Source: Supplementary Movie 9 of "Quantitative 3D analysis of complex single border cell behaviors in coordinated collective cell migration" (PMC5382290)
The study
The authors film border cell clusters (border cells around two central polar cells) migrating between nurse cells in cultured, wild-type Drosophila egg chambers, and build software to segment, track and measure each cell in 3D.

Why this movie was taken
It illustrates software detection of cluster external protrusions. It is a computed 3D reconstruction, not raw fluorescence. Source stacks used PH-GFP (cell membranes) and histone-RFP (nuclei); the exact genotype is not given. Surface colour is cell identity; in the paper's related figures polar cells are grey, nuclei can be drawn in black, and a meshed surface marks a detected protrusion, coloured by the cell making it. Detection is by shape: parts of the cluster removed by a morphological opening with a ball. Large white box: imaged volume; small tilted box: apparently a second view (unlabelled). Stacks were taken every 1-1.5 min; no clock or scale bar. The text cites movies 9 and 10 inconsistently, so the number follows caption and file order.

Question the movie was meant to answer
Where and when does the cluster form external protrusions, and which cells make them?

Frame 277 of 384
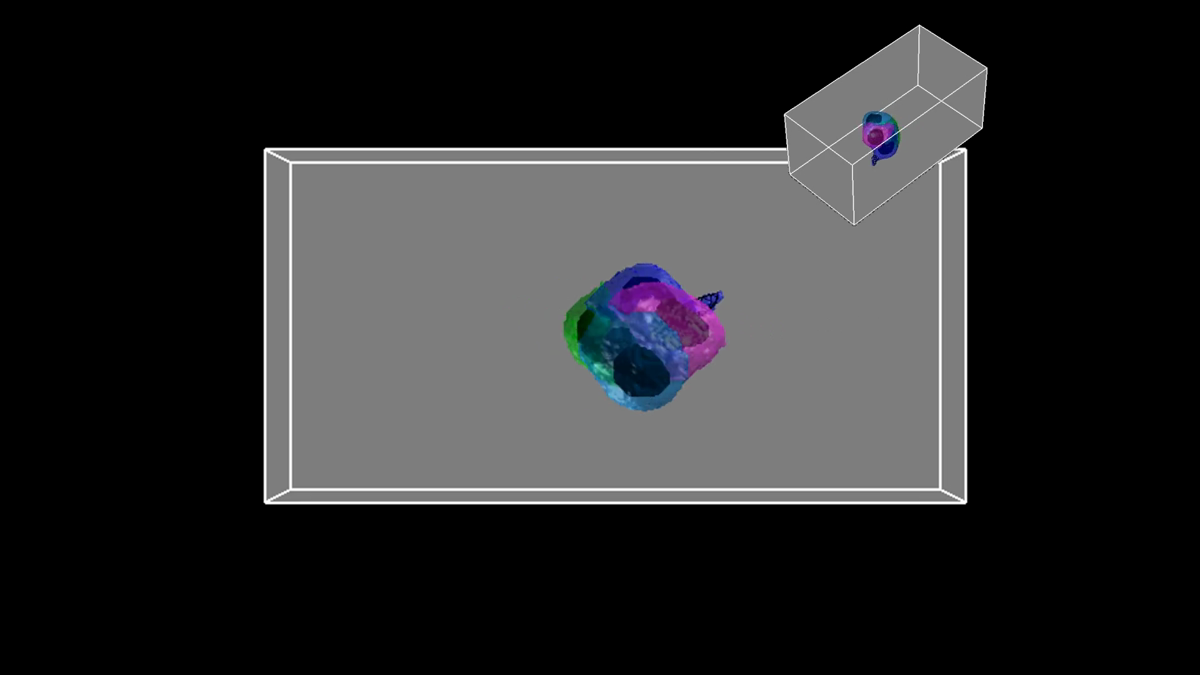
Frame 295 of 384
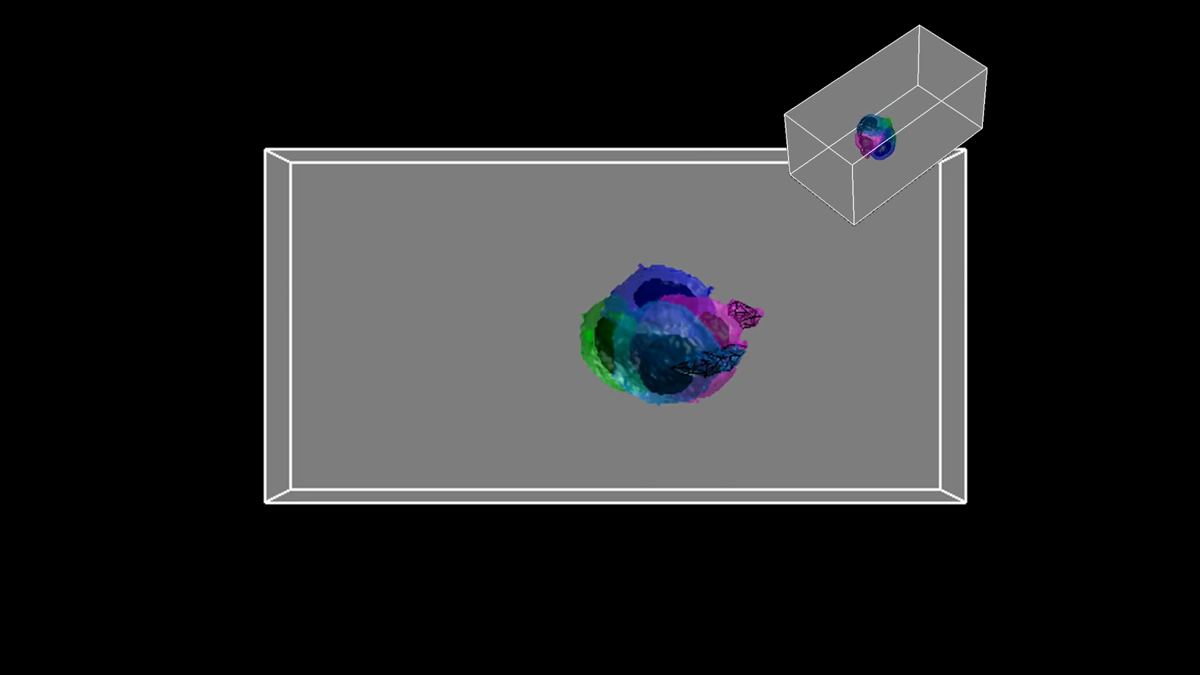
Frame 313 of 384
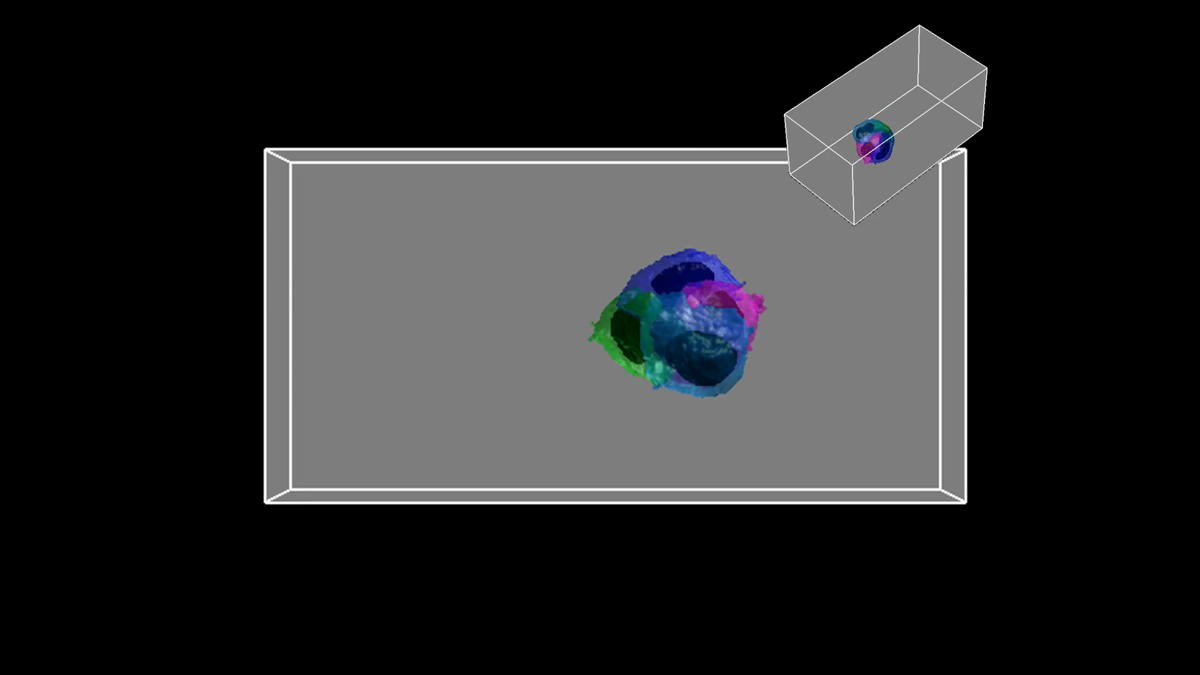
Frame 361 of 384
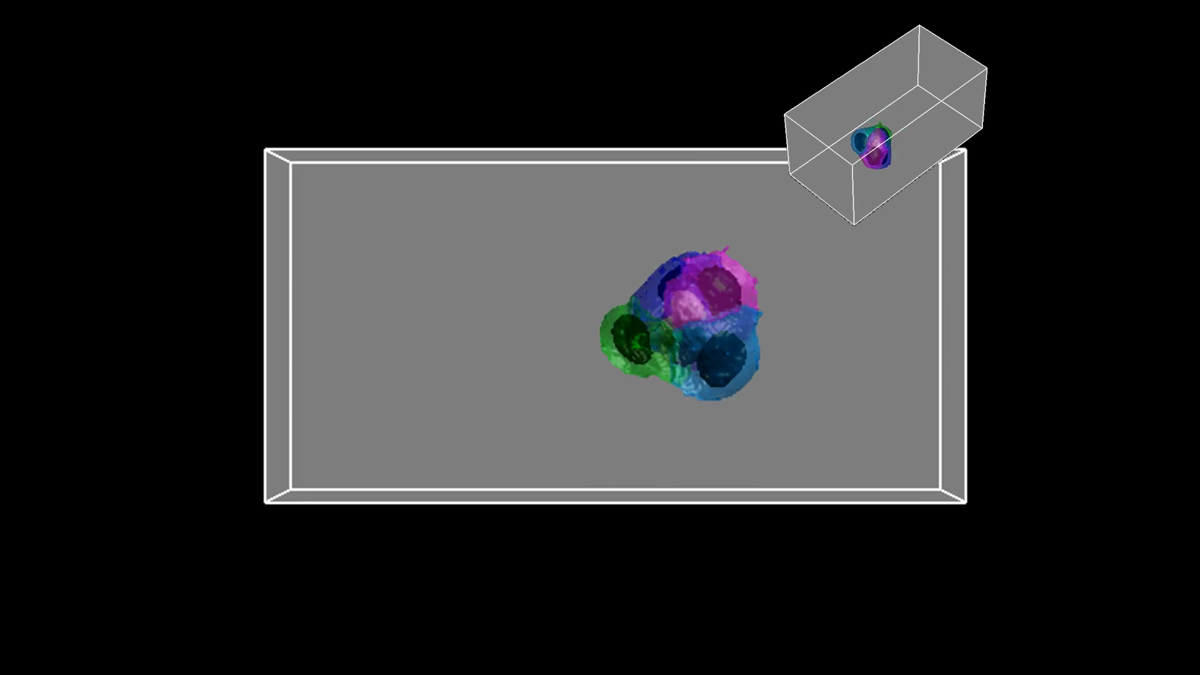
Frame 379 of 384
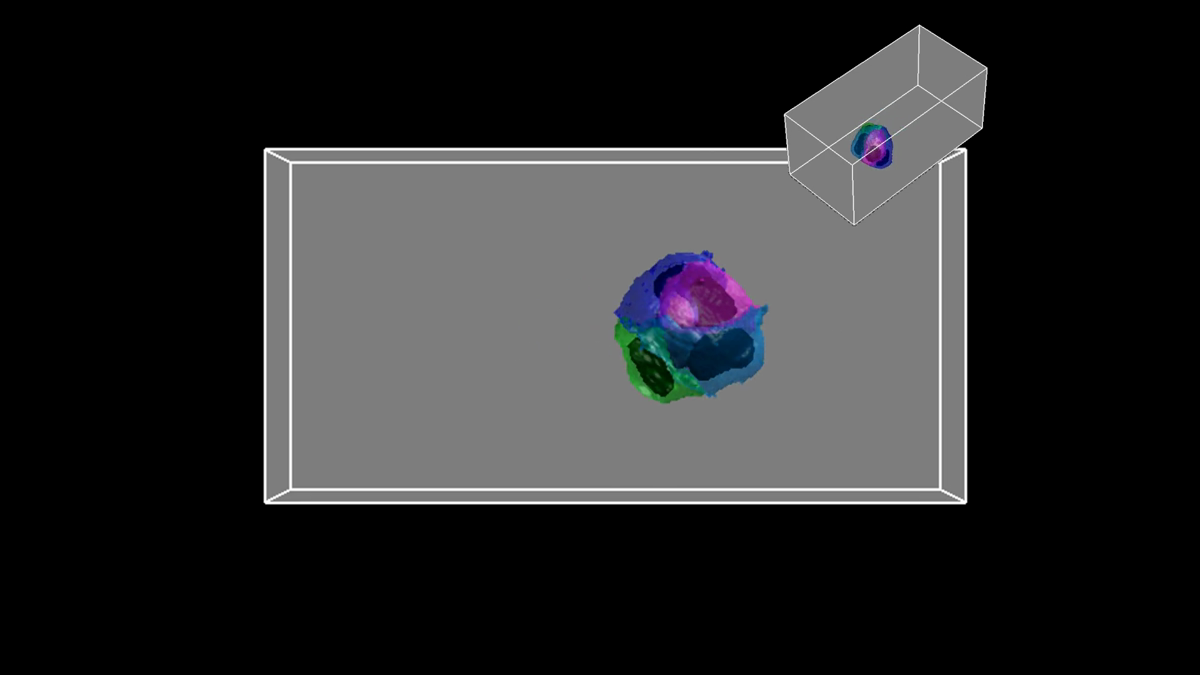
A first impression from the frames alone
The front stops at nearly one fixed limit before detected arms are lost, whichever cell is there. By eye, the foremost edge stays almost in place from 295 to 379, although it is made first by arms of the first flanking cell and follower, then by the follower's blunt body. The stop begins while two meshed arms are still present (295-303), and the rear closes up behind it until the cluster is compact. So arm loss may follow a stall instead of causing it. An undrawn obstacle, a tight nurse-cell junction, or a local guidance limit could set the stop; imaged volume remains ahead. This complicates the label that protrusions drive running.

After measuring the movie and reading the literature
Cell cluster's front stops as it rounds up
In one filmed fly cell cluster the front edge does stop for the last 15 time points, but its large forward arms had already shrunk and the whole cluster then stops and rounds up, so nothing shows that a fixed barrier stopped it first; the cause of the stop is untested.

Limits first. This is one cluster and one stop, seen in projection. The decisive test, laying the front over nurse-cell membranes, cannot be run because they are not drawn, and the only other movie with a measurable surface front did not show the plateau (0 of 1).

Border cells travel as a small cluster between nurse cells, and the source paper links forward arms to "running". The first reader saw the front stop while arms remained and asked whether the stop comes first.

The stop is real. In 15 of 15 time points from frame 298 to 382 the front stays within 12 px (about 1.7 um, inferred scale), after advancing about 9 px per time point. Tip colour confirms that magenta and then azure hold it, first as arms and then as a blunt body. The paper states that drift was corrected.

The proposed order fails for the main arms. Forward-arm area falls from 1610 to 231 px2 at time point 31, and this is the best step for 5 of 5 opening radii. The breakpoints of the front (34.5), centroid (35.5) and body front (36) come later. The reader's "still present" arms are short ones that regrow afterwards, reach the limit and vanish 1-2 time points later. For these small arms the reader's order is possible.

The opposite claim, that losing arms stops the cluster, is not shown either. Of three sharp arm drops in the movie, two were followed by unchanged speed, and after the third the body advanced for about four more time points. Arm size and movement correlate over a broad range of lags.

A fixed limit is not needed. Front-to-centroid distance falls from about 110 to about 79 px as the body catches up, and then front and centroid scatter equally (SD 3.5 px each). A compact cluster standing still explains the apparent line. Whether it rotates is undecided: 2D angular momentum did not rise, but few nuclei were tracked.

The cause of the pause is untested. Modelling work proposes slowing where nurse-cell gaps widen and attractant gradients flatten. The source paper already reports that phases with little forward movement carry few external protrusions and near-zero forward speed, and leaves the transition mechanism open. What remains is the timing of one stop. I rate it an ordinary run-to-pause change of low interest; a local barrier is possible but unlikely.

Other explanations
1. Weaker guidance or a nurse-cell junction slows the whole cluster. For: modelling papers link junction gaps to slower migration and pauses. Against: nothing direct; nurse cells are not drawn here, so the overlay test cannot be run. May be the cause of the pause above. About 35% as contributor.
2. A hard obstacle stops the tip and arm loss follows (the reader's idea). For: two cells in turn reach 757-769 px; the short arms vanish 1-2 tp after the front stops; 2 of 3 arm drops did not slow the cluster, so arm loss alone is not enough. Against: the main arms collapse 3.5 tp before the front stops, and the front is no steadier than the centroid. About 8%.
3. Change to the paper's rotating mode. For: the green nucleus moves and azure takes the tip. Against: 2D angular momentum is 0.17-0.38 after the stop, not raised, from only 2-3 nuclei. About 20%, undecidable in 2D.
4. Residual drift. Against: Methods state drift correction; the residue cannot be measured without raw data. About 5%.
5. Segmentation artefact. Against: no area jump at the stop, order unchanged over 5 radii. About 3%.
Rival 1 can be true together with the best explanation, so the numbers do not sum to 100.

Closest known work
PMC5382290 (opened; source and nearest). Same: little forward movement goes with few external protrusions. Differs: no sequence of events. Left as new: only the timing of one stop in one cluster, with the tip passing from one cell to another.

PMC13128136 (passages opened; phase-field model). Same: simulated midway stalls and pauses, and slowing at junctions, credited to George et al. Differs: simulation with the cluster as one object, no arms.

PMC8103818 (Dai et al., tissue topography): not available, so not tested.

PMC6718686, PMC8129793, PMC9556596: search abstracts only, not opened; about protrusion control, none describes this stop there.

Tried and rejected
Could not be run: overlay on raw nurse-cell membranes, residual drift, 3D mesh volumes, and replication of arm loss against stopping in other clusters.

Rejected: the first segmentation clipped the cluster top (redone). Dark-pixel count as a mesh measure is confounded by nuclei. The blue nucleus could not be tracked. The multi-movie script in a check gave no measurements (redone for two movies). A check stopped with an error at its last window, so mode values end at tp45.

Came out against a simple "arm loss stops the cluster": 2 of 3 arm drops were not followed by slowing.

